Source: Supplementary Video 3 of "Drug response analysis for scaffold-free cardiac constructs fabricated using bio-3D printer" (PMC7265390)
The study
The authors print spheroids of human cells (50% iPSC-derived cardiomyocytes, 25% umbilical vein endothelial cells, 25% dermal fibroblasts) onto a needle array to make scaffold-free tubular cardiac constructs. They track the needle tips as an indicator of contractile force and beating, and test how drugs affect them.

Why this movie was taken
It is the isoproterenol test (1 µM; the drug binds β-receptors). A construct cultured on the needles for 7 days is filmed through a stereomicroscope, without fluorescent markers; the needle tips are the tracked points. The construct was incubated with drug for 30 min, then the medium was replaced with drug-free medium. The movie is a single view made of successive clips with printed titles; the first reads "Before addition of the isoproterenol" and the last "20 min after removal of the isoproterenol". The camera recorded 30 frames per s; playback speed and scale are not stated, and many frames are duplicates.

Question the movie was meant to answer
Do the beating rate and the size of the needle tip movement differ between before, during and after isoproterenol treatment, and if so, how?

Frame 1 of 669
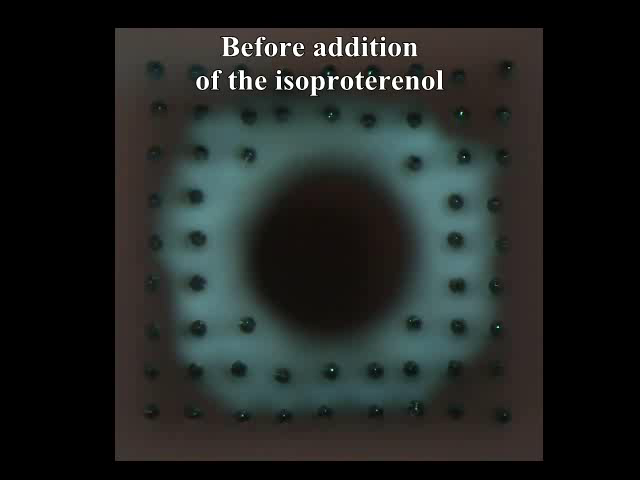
The system is a small ring of human heart tissue. Its printed spheroids have fused over seven days into a continuous wall around an open, rounded lumen, with only a scalloped outer edge hinting at the original units. Cardiomyocytes supply the force; fibroblasts probably contribute matrix and mechanical continuity, while endothelial cells may support the tissue, though no cell type can be distinguished here. iPSC-derived cardiomyocytes normally fire spontaneously, pass the action potential through gap junctions, and shorten when calcium activates their sarcomeres. The wall should then pull on the needles piercing it, so tip excursion reports force, and its repetition reports beating rate.

Isoproterenol will test β-adrenergic control. In cardiomyocytes, β-receptors raise cAMP through Gs; cAMP speeds pacemaking, and PKA enhances calcium entry and reuptake. A faster beat is therefore expected, but a stronger one is less certain, because iPSC-derived cells often have immature calcium handling and less filling time between beats.

The tissue is now in its drug-free baseline, intact and still held on the needles. Several tips sit slightly off a regular grid, which could reflect resting tension, compaction or imperfect needle alignment. One still cannot reveal the contraction phase, rate or amplitude.

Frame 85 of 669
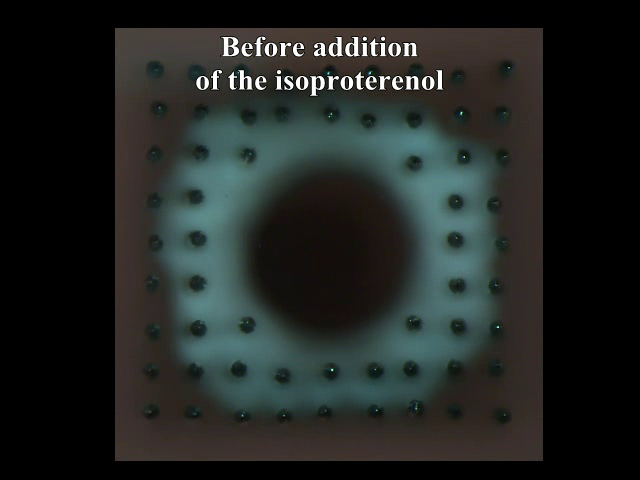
The construct beats once in this stretch of baseline. Around frame 25 the coupled cardiomyocytes shorten together and pull the needle tips toward the lumen; the pull peaks near frames 29–31 and has faded by about frame 45. The tips then rest until frame 85, so the spontaneous rhythm is slow, with a diastole of at least 40 frames in which calcium is presumably low and cross-bridges mostly detached.

The twitch is small: the tips that respond move on average under 2% of the needle spacing. It is nevertheless contraction, because the pull is directed inward around the whole ring while needles standing clear of the tissue stay still. Tips at the outer edge of the wall move several times more than those beside the lumen, some of which barely move. Probably the outer needles are pulled by tissue on one side only, while needles nearer the lumen are pulled from both sides and the forces partly cancel. The lumen itself does not resolvably narrow.

The off-grid tips return to the same displaced rest positions after the beat, so that pattern is static: misalignment, or lasting tension from compaction.

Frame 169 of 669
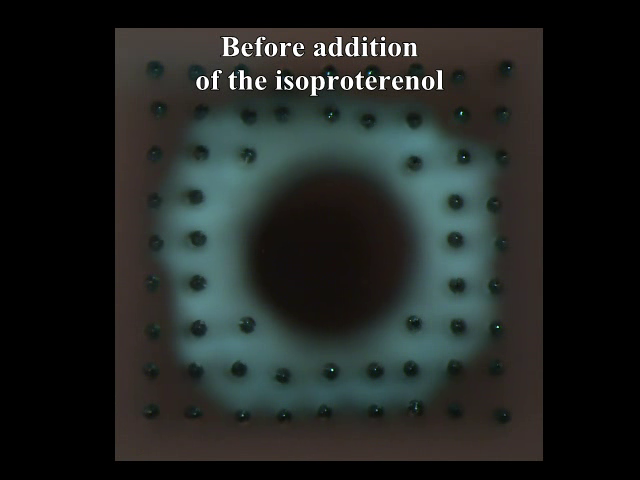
The construct beats twice more at baseline, with twitches beginning near frames 93 and 155 and a long rest between them. With the first twitch, the intervals average about 66 frames. A construct from the same study paced at 1 Hz (its Video 1) twitches about every 30 frames, so if this movie plays at the same speed the spontaneous rate is near 27 beats per minute. That is a slow pacemaker, and it leaves ample room for β-adrenergic acceleration.

Each twitch stays above half its height for about 10 frames, or roughly a third of a second, with a quick rise and a slower fall, as expected when calcium release is rapid and its reuptake slower. The three twitches pull the tips by similar amounts, and the responding tips reach half of their pull within about a frame of one another, so the fused spheroids act as one coupled tissue at this resolution. The tips settle back to the same resting places, which gives a usable reference for rate, size and duration. By frame 169 the third twitch has almost fully relaxed.

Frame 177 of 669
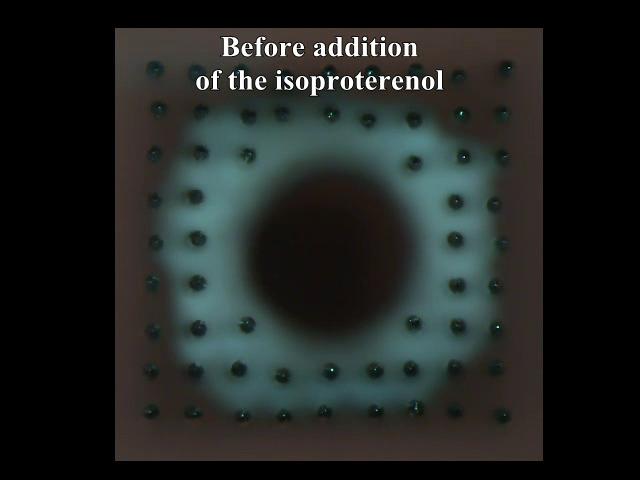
The wall finishes relaxing from its third baseline twitch in this short stretch and passes into diastole. The tips give up the last small remainder of their inward pull and then hold their resting positions, as expected once calcium has been taken back up and cross-bridges have mostly detached, leaving matrix and fibroblasts probably to hold the ring's shape.

No new beat starts, which fits the slow baseline rhythm of about one twitch every 66 frames, since the last one peaked only around frame 163. The soft lumen margin shows no movement that stands out from image flicker, so the needle tips, especially those at the outer edge of the wall, remain the better indicator of contraction.

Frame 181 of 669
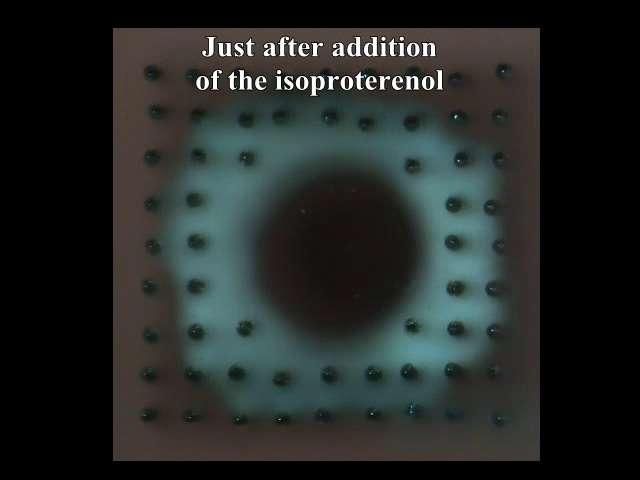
The ring has now met isoproterenol: the printed title marks a new clip, with the drug just added. β-receptors bind agonist within seconds, and in other cardiomyocyte preparations cAMP and PKA change pacing and calcium cycling within seconds to a few minutes. Signalling has therefore probably begun, but drug penetration into this thick wall may delay the response of deeper cells. One moment from the new clip cannot show whether beating has changed.

The wall and lumen sit differently beneath the tips, but this is not a contraction. All the tips shift together and keep nearly the same spacing, while the deeper tissue is displaced as a whole, as expected if the dish was repositioned or tilted during drug addition. The lumen remains open at a similar width, with no sign of sustained tightening. The off-grid tips keep their pattern across the cut, further favouring static misalignment or lasting tension. Drug-phase excursions must be measured against this clip's own resting positions.

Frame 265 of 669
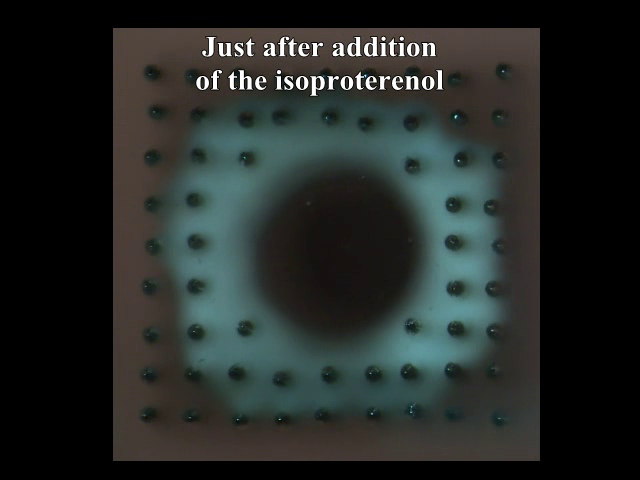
The construct now beats much faster: just after isoproterenol addition three twitches begin near frames 191, 217 and 245, about 27 frames apart where baseline twitches were about 66 apart. If the movie runs at 30 frames per second, that is roughly 67 beats per minute, up from about 27. This is the expected direction for β-receptor stimulation, in which cAMP speeds pacemaking; other human iPSC-derived cardiac microtissues also beat faster in isoproterenol (PMC7645446). A change in temperature or medium during handling could contribute, since another construct in this study beats about twice as fast at 37 °C as at 27 °C (its Video 2).

Each twitch is also briefer, about 6 frames at half height against 10, which would follow if PKA sped calcium reuptake and cross-bridge release, though a faster rhythm or warmth can shorten twitches too. The inward pull is about as large as before, so rate and duration have changed more than excursion. The tips relax to rest between beats, with no sustained tension.

Specks over the lumen drift one way at different speeds without reversing in step with the beats, which fits mixing or convection in the medium.

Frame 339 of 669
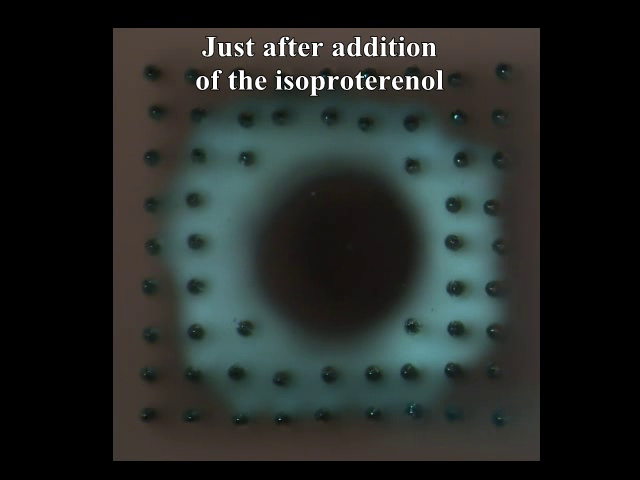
The construct keeps beating at its faster rhythm through the rest of this early-drug clip, with twitches beginning near frames 271, 297 and 325. All six twitches of the clip are evenly spaced, about 27 frames apart, so this is a stable rhythm and not a short burst set off by handling. The responding tips are pulled inward about as far as at baseline (about 6% less on average, within beat-to-beat variation), so the extra beats come without stronger ones.

That pattern fits β-receptor signalling acting on pacemaking and relaxation more than on peak force: in another human engineered heart tissue, isoproterenol shortened relaxation with no effect on force (PMC10352809). Shorter filling of calcium stores between beats could also offset any gain in calcium entry. The twitches remain short, about 6 frames at half height, and the wall returns to rest before each new beat.

One speck over the lumen still creeps slowly in the same direction, with no back-and-forth motion resolved.

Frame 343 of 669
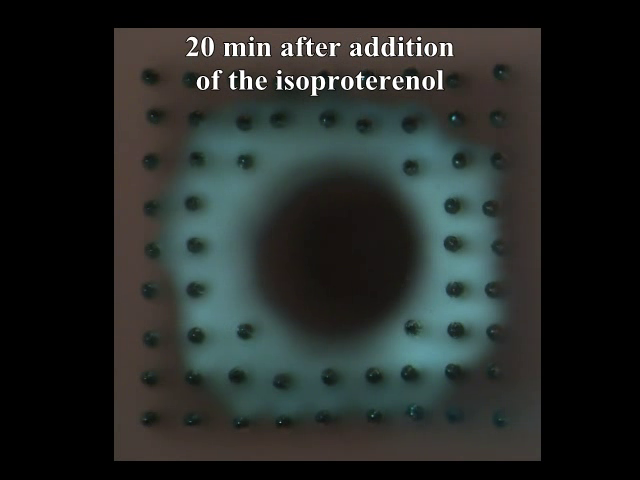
The construct has now spent 20 minutes in isoproterenol, according to the new title, so the drug has probably reached much more of the wall. In other cardiomyocytes, cAMP and PKA signalling is well established by this time, though phosphodiesterases and receptor desensitization by GRKs and β-arrestin can already be blunting it. Whether the fast rhythm seen just after addition has held, grown or faded cannot be read from one moment of a new clip.

The tissue shows no sustained tightening across the 20 minutes: the lumen stays open at about the same width, and the tips keep their spacing and off-grid pattern. The tips' displacement is a slight rotation of the whole array, shared by needles outside the tissue, so it reflects repositioning between clips and not contractile pull. Rate and excursion at this stage must be measured from this new resting position.

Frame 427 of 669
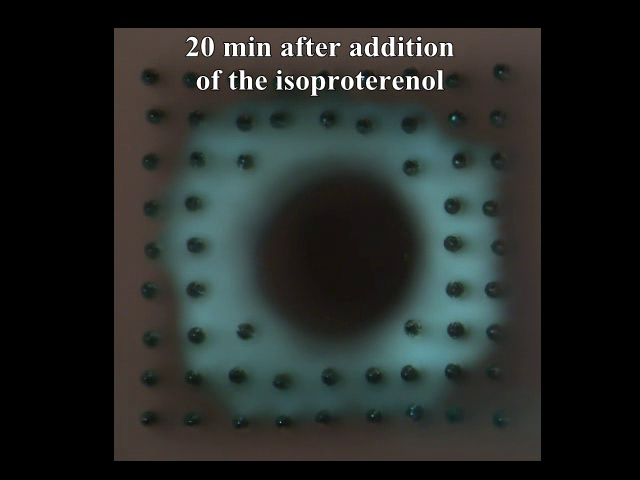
The construct is still beating fast after 20 minutes in isoproterenol: three twitches begin near frames 355, 383 and 411, about 28 frames apart, or a little over 60 per minute if the movie runs at 30 frames per second. The rate is therefore close to that just after addition and more than twice baseline. Receptor desensitization, if it has begun, has not removed the acceleration, probably because agonist is still present and cAMP stays raised.

The twitches are still short, about 6 frames at half height, and the tips are pulled inward about as far as at baseline. More time for the drug to penetrate has thus not added excursion, which argues against slow diffusion as the reason force did not rise. Saturated calcium activation, immature calcium handling or the short rest between beats are likelier limits, but none is measured here.

A faint speck creeps steadily along the lumen's margin in one direction while the wall beats, so the medium's drift is probably convection; no pulsing is resolved.

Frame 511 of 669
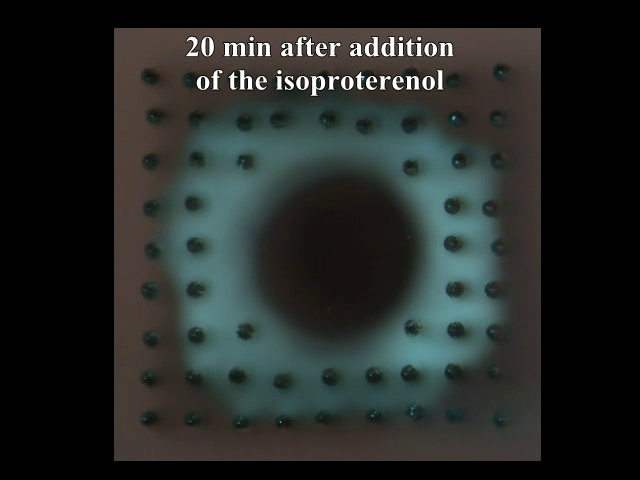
The construct continues at its fast, regular rhythm through the rest of this stretch at 20 minutes in isoproterenol, with twitches beginning near frames 442, 471 and 497. Across the clip the intervals average 28 frames and vary only slightly, so one dominant pacemaker probably drives the whole coupled ring, and no extra or dropped beat appears. Strong β-stimulation can provoke triggered activity through calcium overload, but there is no sign of it here.

The tips move inward by nearly the baseline amount at every beat and recover fully. The wall is shortened for only about a fifth of each cycle, because the twitches have become brief as the beats have moved closer together; rapid relaxation preserves a clear diastole at the higher rate. The steady resting positions also argue against contracture.

The speck by the lumen's margin keeps creeping the same way. This supports slow convection in the medium, but since its depth is unknown, it cannot rule out weak pumping within the lumen.

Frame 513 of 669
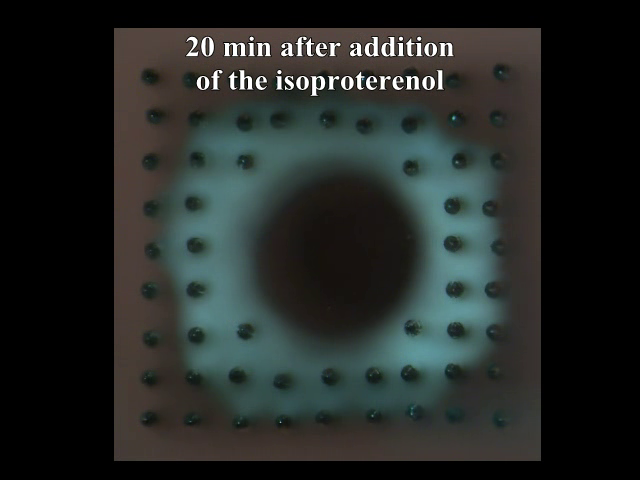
The construct did not visibly change over these two frame steps, still under isoproterenol: the tips along the wall and beside the lumen hold their positions, and the lumen margin stays put. The cardiomyocytes are therefore not caught in a resolvable phase of rapid shortening or relaxation. Because the tips also match their positions earlier in this clip, the wall is probably between twitches, with calcium low, and not held at peak contraction.

The interval is too short to say more. At the camera's rate, two steps would span less than a tenth of a second if playback is real-time, while twitches in iPSC-derived cardiomyocytes typically last several tenths, and duplicated frames could make the true span shorter still. It neither supports nor weakens a drug effect on rate or force.

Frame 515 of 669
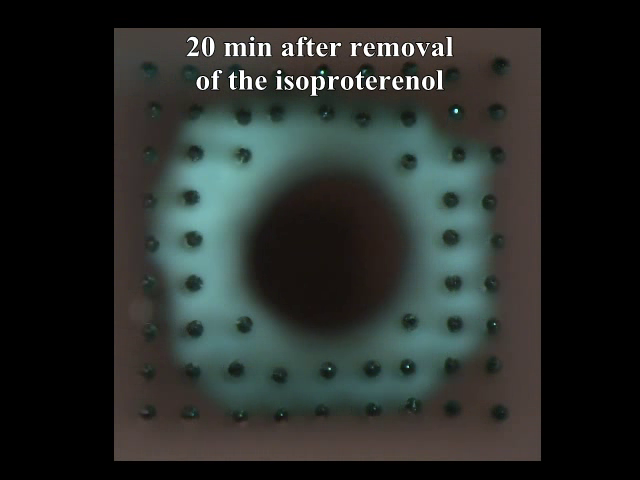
The construct is now 20 minutes into washout, according to the new title, roughly half an hour after the previous clip given the 30-minute treatment. With the medium replaced, isoproterenol should leave β-receptors quickly as it diffuses out, though the thick wall may hold some back. In other cardiomyocytes, phosphodiesterases then clear cAMP and phosphatases reverse PKA's effects on calcium handling, so pacing should fall toward baseline. Receptors internalized during exposure may recover more slowly, but one moment of this clip tests none of this.

The ring came through treatment and washout intact, with the lumen open at nearly the same width and the tips keeping their spacing and off-grid pattern. Resting tension therefore shows no clear lasting change. All the tips, including those outside the tissue, shift together, while the deeper wall slides sideways beneath them, so this is repositioning or tilt after the medium change, not contraction. Recovery must be judged from this clip's own resting positions.

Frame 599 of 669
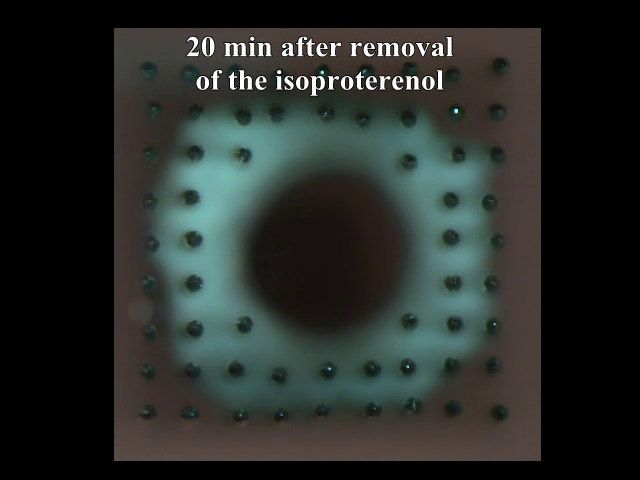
The construct has not slowed in drug-free medium: twitches begin near frames 533, 561 and 589, again about 28 frames apart, as in isoproterenol and more than twice the baseline rate. Twenty minutes of washout have therefore not reversed the acceleration. Drug held back in the thick wall, or cAMP and PKA phosphorylation that outlast the agonist, could sustain it. So could a cause other than the drug, such as warmer or fresh medium, since another construct in this study speeds up with temperature (its Video 2); this movie cannot separate these.

The twitches remain brief, about 6 frames at half height, so the quicker relaxation also persists. The inward pull now looks somewhat smaller, about a fifth below baseline, and nearly all responding tips share the reduction. The force per beat may therefore have dropped while the rate stayed high, although the change in lighting and position between clips makes a difference of this size uncertain.

Tips outside the tissue stay still, and the wall returns to the same rest after each beat, without contracture or loosening.

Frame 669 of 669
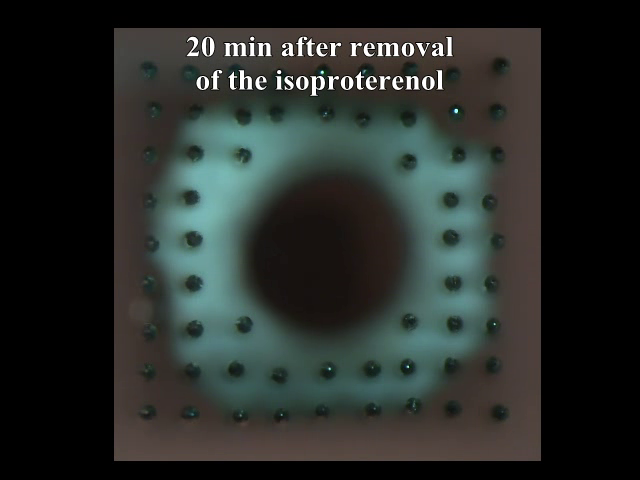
The construct ends the movie still beating fast, with two more twitches beginning near frames 617 and 645. The five twitches of the washout clip are about 28 frames apart, or roughly 64 per minute at 30 frames per second, and show no slowing from first to last. Each is brief, pulls the tips inward around the ring, and is followed by full relaxation.

Across all the clips, the rate more than doubled on isoproterenol addition, held at 20 minutes, and had not recovered 20 minutes after removal. Twitches shortened from about 10 to 6 frames at half height and stayed short. The pull on the needles barely changed during treatment and was modestly smaller after it. A rise in rate and faster relaxation without a rise in force is a plausible β-adrenergic response for immature iPSC-derived cells. Its persistence leaves open whether residual drug, lasting cAMP signalling or conditions such as temperature sustain it. Longer washout and a vehicle-treated construct handled the same way would tell.

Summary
The construct is a ring of fused spheroids in which coupled cardiomyocytes shorten together and pull the needle tips toward the lumen. Isoproterenol is known to raise cAMP through β-receptors; cAMP speeds pacemaking, and PKA speeds calcium cycling.

At baseline (frames 1–180) the ring twitches three times, about 66 frames apart. Just after drug addition (181–342) it twitches six times, about 27 frames apart; at 20 min (343–514) six times, about 28 apart; and 20 min after removal (515–669) five times, still about 28 apart. The twitches are small, averaging under 2% of the needle spacing over the responding tips, but they point inward around the ring while needles clear of the tissue stay still. The wall relaxes fully between beats, with no contracture or detachment. Between clips, tips inside and outside the tissue shifted together, which indicates repositioning. Specks drifted one way through the medium in both drug clips.

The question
Yes for rate, little for movement size. If the movie runs at 30 frames per second, as a 1 Hz-paced construct from the same study suggests (its Video 1), the rate rose from about 27 beats per minute to about 67 just after addition and about 63 at 20 min, and was still about 64 at 20 min after removal. Tip movement changed by only about 5% during treatment, within beat-to-beat variation, and was about a fifth smaller after removal; lighting and position changes between clips make that last difference uncertain. Twitches shortened from about 10 to 6 frames at half height on drug addition and stayed short. So isoproterenol treatment was followed by faster, briefer beats, not larger ones, with no recovery of rate in this washout. This is one construct without a vehicle control, and baseline rests on three beats.

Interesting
First, the rate stayed high after 20 min without drug. Drug held in the thick wall or lasting cAMP signalling could explain it, but so could warmer or fresh medium: another construct in this study (its Video 2) beats about every 84 frames at 27 °C and every 44 at 37 °C, with briefer twitches. The persistence is clear; the cause is a guess. A vehicle exchange at logged temperature, longer washout, and propranolol added after removal would separate these.

Second, rate rose without force. In another human engineered heart tissue, isoproterenol shortened relaxation with no effect on force (PMC10352809). Pacing the ring at one fixed rate before and during the drug, with calcium imaging, would show whether the faster rhythm hides a gain in force.

Third, tips at the outer edge of the wall move several times more than those beside the lumen, some of which hardly move. Probably pull from both sides partly cancels around the inner needles. The pattern recurs in every clip; the mechanism is a guess. Mapping strain through the wall, and cutting the ring at one side, would test it.

